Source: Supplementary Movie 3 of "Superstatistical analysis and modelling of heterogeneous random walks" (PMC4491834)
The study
The authors track single migrating tumour cells in different environments (inside a 3D collagen gel, on uncoated plastic, on fibronectin-coated plastic). From each trajectory they estimate two quantities over time: persistence (how much a step keeps the direction of the previous one) and activity (the spatial scale of the movement).

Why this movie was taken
It is the example of migration on a flat surface, tissue culture-treated plastic; the separate fibronectin movie indicates that this one is the uncoated condition. The cells are MDA-MB-231, a human breast carcinoma line, with no drug or genetic treatment mentioned. Time-lapse integrated modulation contrast, a transmitted-light method, so grey levels are not a fluorescent marker. Single panel. Small black circles and red lines are drawn over the image; the caption does not explain them, but they look like tracked cell positions and their paths. The clock at upper left (h:min) runs from 00:05 to about 19:40, although the caption says 18 h. Scale bar 100 µm.

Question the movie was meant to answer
What shapes do individual cells take on this flat surface, and what kind of paths do they follow over many hours?

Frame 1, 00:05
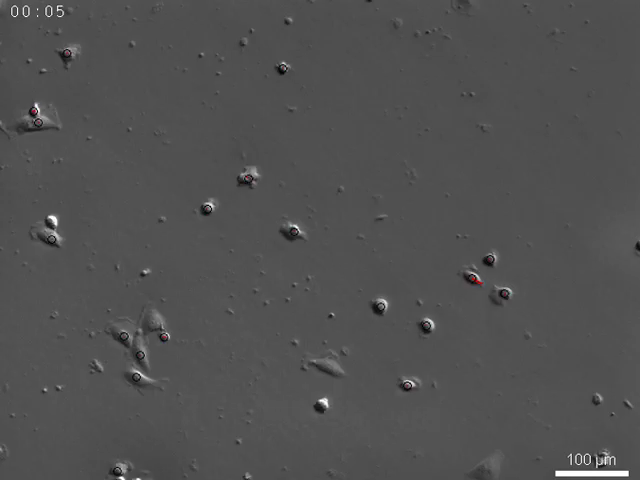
These MDA-MB-231 breast carcinoma cells migrate mostly as individuals, because this mesenchymal-like line makes only weak cell-cell junctions. On flat plastic, such cells are known to crawl by polymerising actin into a thin lamellipodium, gripping the surface through integrins, and pulling the rear forward with myosin II. With no fibronectin coating, the integrins probably bind proteins adsorbed from serum or secreted by the cells. A path stays straight while one front dominates and turns when a rival protrusion wins. The experiment follows that balance as persistence, and the scale of movement as activity, in each cell over time.

At the start the population is sparse and mixed in its adhesion. Many cells are still compact and rounded, about 20 µm across and tall enough to give strong relief, while others have flattened to roughly 50 µm or more. In the small group in the close-up, one cell already looks polarised, with a thick body drawn out into a tapering, fibrous extension, although a still frame cannot show whether that is its front or its rear. Incomplete spreading after seeding probably explains most of the rounding; division, weak adhesion or death could account for some. The tracks have barely begun, so neither speed nor persistence can be judged yet.

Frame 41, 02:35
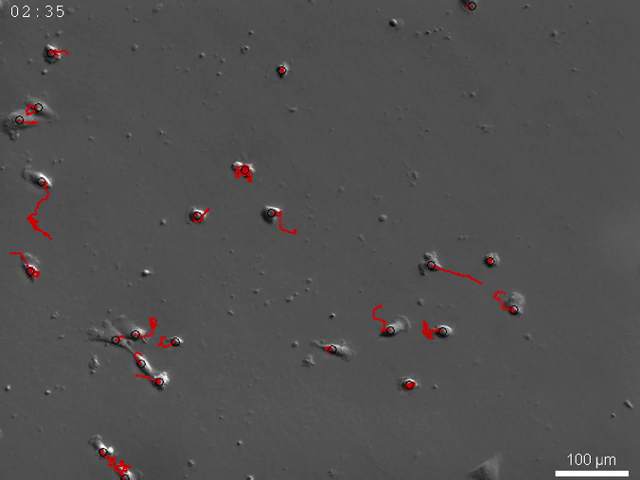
The cells now diverge in how they move, although they share one surface. One cell by the right-hand trio travels about 75 µm almost straight, roughly 30 µm/h, so a single front probably stays dominant. The tracked cell at left edges forward, dithers near 01:20, then turns sharply and moves off, as if a new front had won. Several compact cells barely leave their starting points. One lobed cell pushes out smooth, round bulges up to about 18 µm across that appear, vanish or swap sides within minutes, so its tracked centre jumps between lobes and its path knots. They resemble blebs, which cortical contraction inflates by pressure rather than by actin assembly (PMC3989058), and they give it no lasting traction.

Shape can reverse within an hour. A flat cell in the close-up group rounds up by 00:25–00:50, then respreads and crawls toward its neighbour without visibly dividing, so rounding is not only incomplete spreading. Another extends a process about 60 µm long by 01:40, loses it by 02:05 and shifts the opposite way, probably through actomyosin retraction after adhesion release. A bright round body beside the left-hand cell comes and goes twice before 01:10, probably a similar bulge or a loosely attached cell. A separate bright, round cell vanishes by 00:35, probably because it was loosely attached or dying.

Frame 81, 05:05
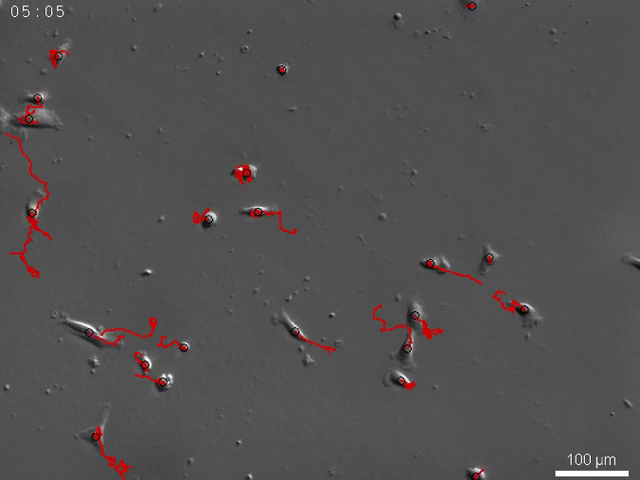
More cells now gain traction, and individual cells switch between dithering and directed crawling. An elongated central cell that had barely moved begins a nearly straight run after about 03:20, covering roughly 55 µm, probably because one front became dominant. Two nearly stationary cells also spread late, one becoming angular and one gaining a thin lamella, which supports slow spreading for some rounded cells; the isolated compact cell still stays put.

Contact seems to redirect movement. Two right-hand cells meet around 03:20–03:50, turn about 90° and lengthen in opposite directions while still close, resembling contact inhibition of locomotion. The fast left-hand cell advances about 60 µm in 75 min, pauses against a flat neighbour, then veers out of view. Another cell approaches its path, joins it by about 04:30 and then moves along it, but half an hour of overlap is too little to establish trail-following.

In the close-up, two overlapping cells become one resolvable elongated shape with one marker by 04:35; overlap, fusion or a tracking ambiguity remain possible.

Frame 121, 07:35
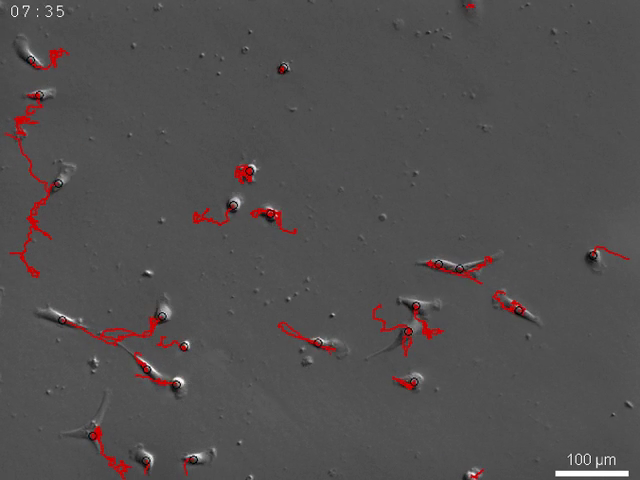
Polarity in these cells proves reversible, so paths fold back along their own axis. The elongated central cell creeps on until about 06:20–06:40, then runs back beside its earlier path with a broad lamella at the opposite end. Its old front probably lost adhesion and became the rear as actin assembly shifted.

The overlapping pair separates by 05:25, ruling out my earlier fusion option; its members end roughly 135 µm apart, one largely retracing the route in. Yet the two cells upper right of the trio converge until end to end, so contact does not always repel.

A flat left-hand cell rounds up within 10 min, between 05:25 and 05:35, stays round for about an hour, and is two bright bodies by 06:35–06:40. This probably is mitosis, although both are gone by 06:50, so they probably detached and spreading daughters cannot be confirmed. The following cell keeps within about 6 µm of its predecessor's route until about 07:05, advancing some 40 µm further along it, then leaves it. That favours some reuse of the old path, although chance or a shared obstacle remains possible. The branched lower-left cell holds opposing processes and barely moves, consistent with balanced traction, while the isolated compact cell remains put.

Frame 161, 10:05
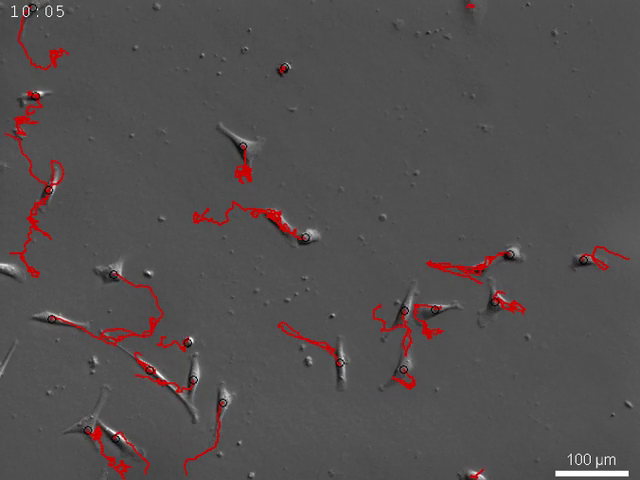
Several cells switch into a more persistent state here, and some now turn by steering the front instead of reversing. The lobed cell that had knotted its path in place sends out one broad lamella by 08:20 and leaves the knot almost straight, about 35 µm. It has probably exchanged rounded bulges for an adhesive, actin-driven front; other tumour cells make a similar bleb-to-lamellipodium switch when adhesion is higher (PMC3989058). By 10:05 that front has forked, so the direction is contested again. Left of centre, another cell swings its lamella sideways between 08:20 and 09:10 while a thin tail lags, then pulls the tail in, tracing a smooth arc. The central elongated cell likewise pivots about 90°. A cell near the bottom runs roughly 85 µm with a broad front and tapered rear.

The left-hand follower strays about 30 µm from its predecessor's route, makes a tight hairpin near 09:00, and by 10:05 has returned to that route, heading back down it. Contact outcomes remain mixed. The round cell beside the long spindle flattens, forks, and by 10:05 lies across its neighbour, while the two cells above them line up head to tail and shift together. The isolated compact cell stays put.

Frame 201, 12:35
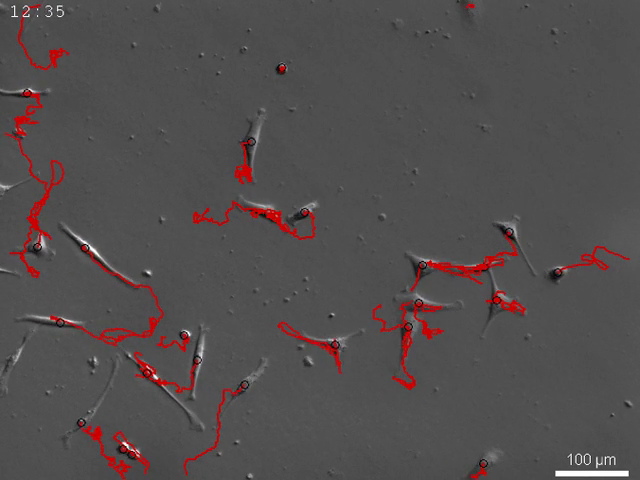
Competition between opposite ends now separates advancing cells from stretched, stalled ones. The left-of-centre cell gathers its lobes into a single front and moves roughly 45 µm by 11:20; its body then nearly stops while the cell lengthens from about 80 to 130 µm. Most of that growth comes from its former rear, whose tip pushes more than 50 µm back along the cell's own path while the leading tip gains only about 25 µm. A second front therefore probably pulls against the first. The far-right cell keeps its body almost still for two hours, stretching to about 85 µm by 12:05, then compacts about 40 µm further on by 12:35, probably as myosin contraction pulled its tail free.

Near the bottom left, a spindle-shaped cell rounds up by 12:05 and becomes two adjoining bright bodies, each with a marker, by 12:35. This is probably division, and better evidence of mitotic rounding than the earlier pair.

The formerly lobed cell resolves its forked front into one upward extension, but its body advances little, so choosing a front does not guarantee movement. The trio's top cell crawls away upward and the lowest follows; the isolated compact cell stays put.

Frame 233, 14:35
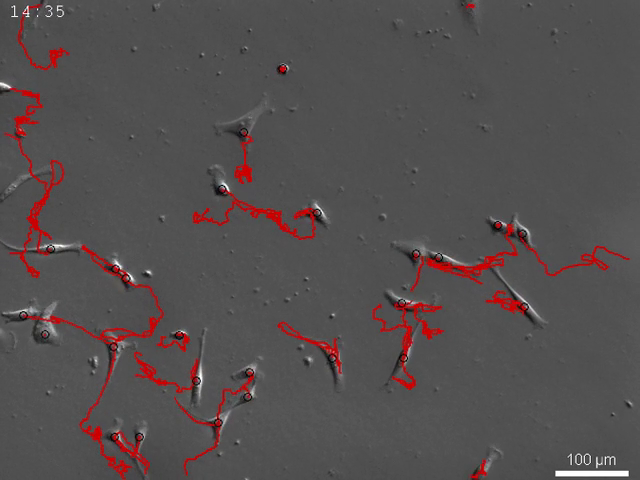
Mitosis now interrupts migration in several cells, resetting their shape and polarity. The stalled left-of-centre spindle first shifts back toward its rear, then rounds up by 13:35 and becomes two bodies by 14:10. The bottom runner rounds by 13:10, is paired by 13:35, and its probable daughters are respreading by 14:35. A right-hand cell probably divides too, though an arriving neighbour crowds the pair. The earlier bottom-left pair has separated into two spread cells, strengthening the division reading. Cells likely dismantle most adhesions to round up, so each daughter must build a new front.

Two other cells follow their long processes, which were therefore fronts. The branched lower-left cell ends its stalemate and crawls steadily about 110 µm. The long spindle instead covers some 65 µm between 13:10 and 13:35, shortening sharply, as expected if its rear suddenly detached under myosin tension.

The head-to-tail pair splits about 130 µm apart; the isolated compact cell stays put.

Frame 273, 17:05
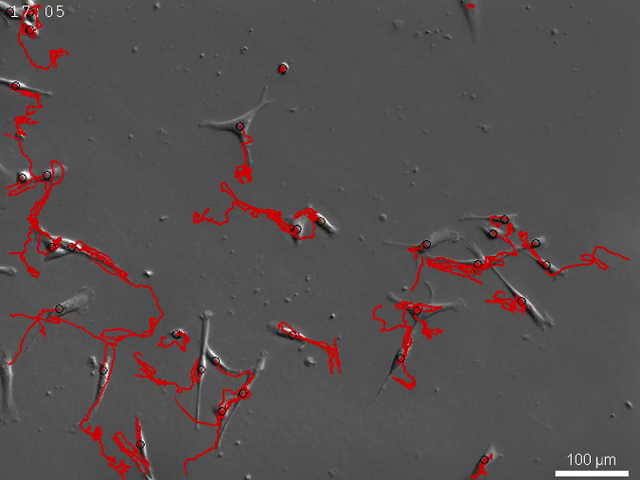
Several cells now reverse and run back over ground they have already covered, so activity stays high while persistence probably dips below zero at each turn. The upper member of the former head-to-tail pair reverses after 15:20 and retraces about 120 µm to its partner. The bottom-centre cell hesitates until about 16:10, then backtracks some 60 µm. The branched lower-left cell loses its forked front, becomes a spindle and slides back down its path. Swapping front and rear along an elongated body would explain this. Matrix left on the uncoated plastic could also favour old routes, since MDCK cells deposit footprints that bias their later paths (PMC8257581), but these paths cannot separate the two.

Division continues. The arched left-hand cell pulls back, rounds by 16:10 and is paired by 16:35; the upper-left corner cell probably follows. The left-of-centre daughters both head back along their mother's route. One of the bottom runner's daughters leaves its sibling and reaches the slender spindle that was once the round cell beside the long one, while the long spindle itself has shortened and overlaps the sibling.

The three-armed upper cell barely advances, consistent with balanced traction; the isolated compact cell stays put.

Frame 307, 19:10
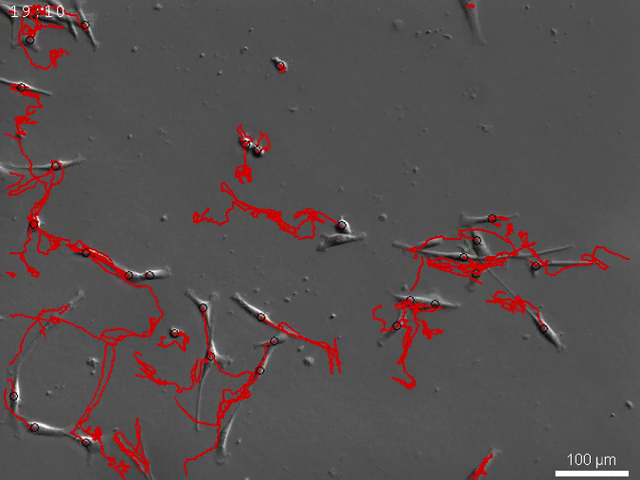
Division and contact now reshape polarity across the population. The three-armed upper cell draws in its arms by 18:05, stays round for about 40 min, and becomes two bodies by 18:50, so its stalemate ends in probable mitosis. One body lies roughly 25 µm away at 18:50–18:55 and is back beside its sibling by 19:10, perhaps still tethered by a cytoplasmic bridge. Rounded cells in the upper-left corner become several elongated cells, one ending about 80 µm away, which supports the earlier division reading as daughters regain traction.

Contact again does not simply repel. The formerly branched cell slides down, fans a lamella toward the left edge by 17:40, and lies end to end with an arriving cell from about 18:25. The bottom-runner daughter or the slender spindle it reached, hard to distinguish while overlapping, glides some 70 µm along the other, perhaps using its body as a guide.

Several cells file back along the left-of-centre lineage's route, but by 19:10 the leading cell extends off it, so old tracks bias direction at most. The isolated compact cell finally grows a short process, yet shifts only about 5 µm.

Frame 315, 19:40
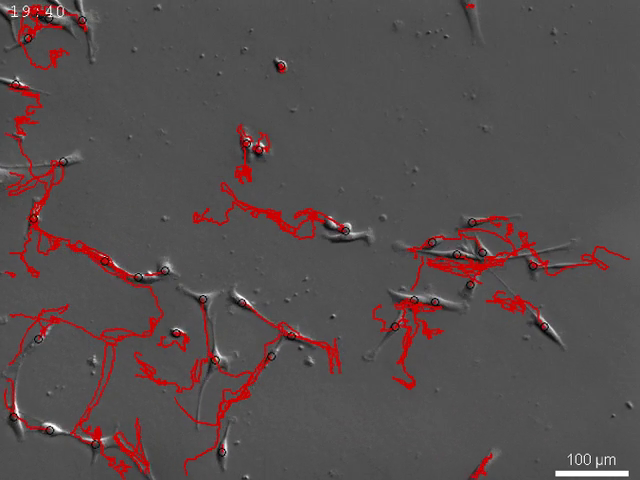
The population ends with cells advancing, stalled or compact side by side, and neighbours often moving in sequence. The left-of-centre file advances together: its leader moves roughly 20–25 µm and swings its lamella upward off its line, while the two followers shift about 15 and 30 µm. At the lower left, one member of the end-to-end pair moves some 15 µm away, the other slides about 20 µm after it, and a third cell behind them advances about 30 µm, so contact here resembles loose following more than repulsion. A thin, flat cell farther back pulls in its far end and withdraws toward them, probably by myosin contraction after adhesion release.

The upper member of the lower-centre pair broadens into a forked front but moves only about 12 µm, consistent with two competing fronts. The three-armed cell's probable daughters remain compact, so they have not yet rebuilt traction. The isolated compact cell still stays put.

Across the movie, straight runs, reversals and knots came from individual cells changing polarity and adhesion on one surface, so persistence and activity must vary within each path.

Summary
MDA-MB-231 cells crawl when one protrusion gains traction and the rear releases, and they dither when protrusions compete. Actin assembly, integrin adhesion and myosin contraction probably drive this cycle, though none is labelled here. At 00:05 many cells were compact. By 05:05 more had spread, and some ran straight while others knotted their paths in place; the clearest knot came from a cell making bleb-like bulges. From about 06:40 the central elongated cell reversed along its own path, and after 08:20 others steered smoothly or, like the lobed cell, left their knots behind a broad lamella. By 12:35 many cells were long spindles, and one stalled while both its ends extended. A probable division had been seen by 06:40; more followed between about 12:05 and 18:50, halting migration while cells rounded. Several pairs separated and moved off, so polarity was rebuilt. Late cells often retraced earlier routes, and some neighbours moved in file by 19:40. Contact variously preceded turning, alignment, separation or following. One isolated compact cell hardly moved throughout.

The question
The movie answers this clearly in qualitative terms, but only partly in numbers. Individual cells are compact, fan-shaped, spindle-shaped or branched, and they switch among these forms: compact cells dominate at 00:05, long spindles and forked cells at 12:35, and a three-armed cell at 17:05 is a compact probable daughter pair by 19:40. Their paths alternate tight knots, nearly straight runs, sharp turns and back-and-forth retracing, visible at 05:05, 12:35 and 17:05. Spindles often move along their long axis, but shape alone does not predict speed. Persistence and activity values are not displayed. In the companion fibronectin movie, cells move farther, with a median net displacement near 38 µm in 2 h against about 16 µm here. Among cells that were moving, direction carried over from one hour to the next to a similar degree. With one field per surface and different cell densities, this does not establish a coating effect.

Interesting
First, daughters and unrelated cells reuse old routes. A left-hand cell follows a predecessor's path within about 6 µm from 04:30 to 07:05 and returns to it by 10:05, and the left-of-centre lineage is retraced at 17:05–19:40. Deposited matrix could bias direction, as MDCK footprints do (PMC8257581), but axial reversal or neighbour contact could also explain it, and the late leader eventually left the route. Confidence is moderate that routes are reused and low in the cause. Test by staining fibronectin and laminin along tracks, then seeding fresh cells after removing the first.

Second, probable divisions cluster after 12 hours, and rounding lasts roughly 30–60 min, imposing low-activity pauses and polarity resets. Confidence is high for several divisions but low for synchrony, given so few cells. Test with a histone and cell-cycle reporter, and compare persistence with divisions excluded.

Third, the isolated compact cell stays within about 10 µm of its start for over 19 hours and grows only a short process by 18:50. A second compact cell, in the lower-left group, also stays small and unspread, and wanders less than 40 µm despite close neighbours, so isolation alone need not explain the failure to spread. Such cells could be poorly adherent, quiescent or dying. Confidence is high in the immobility and low in the cause. Test with viability dyes, adhesion reporters and local fibronectin patches.

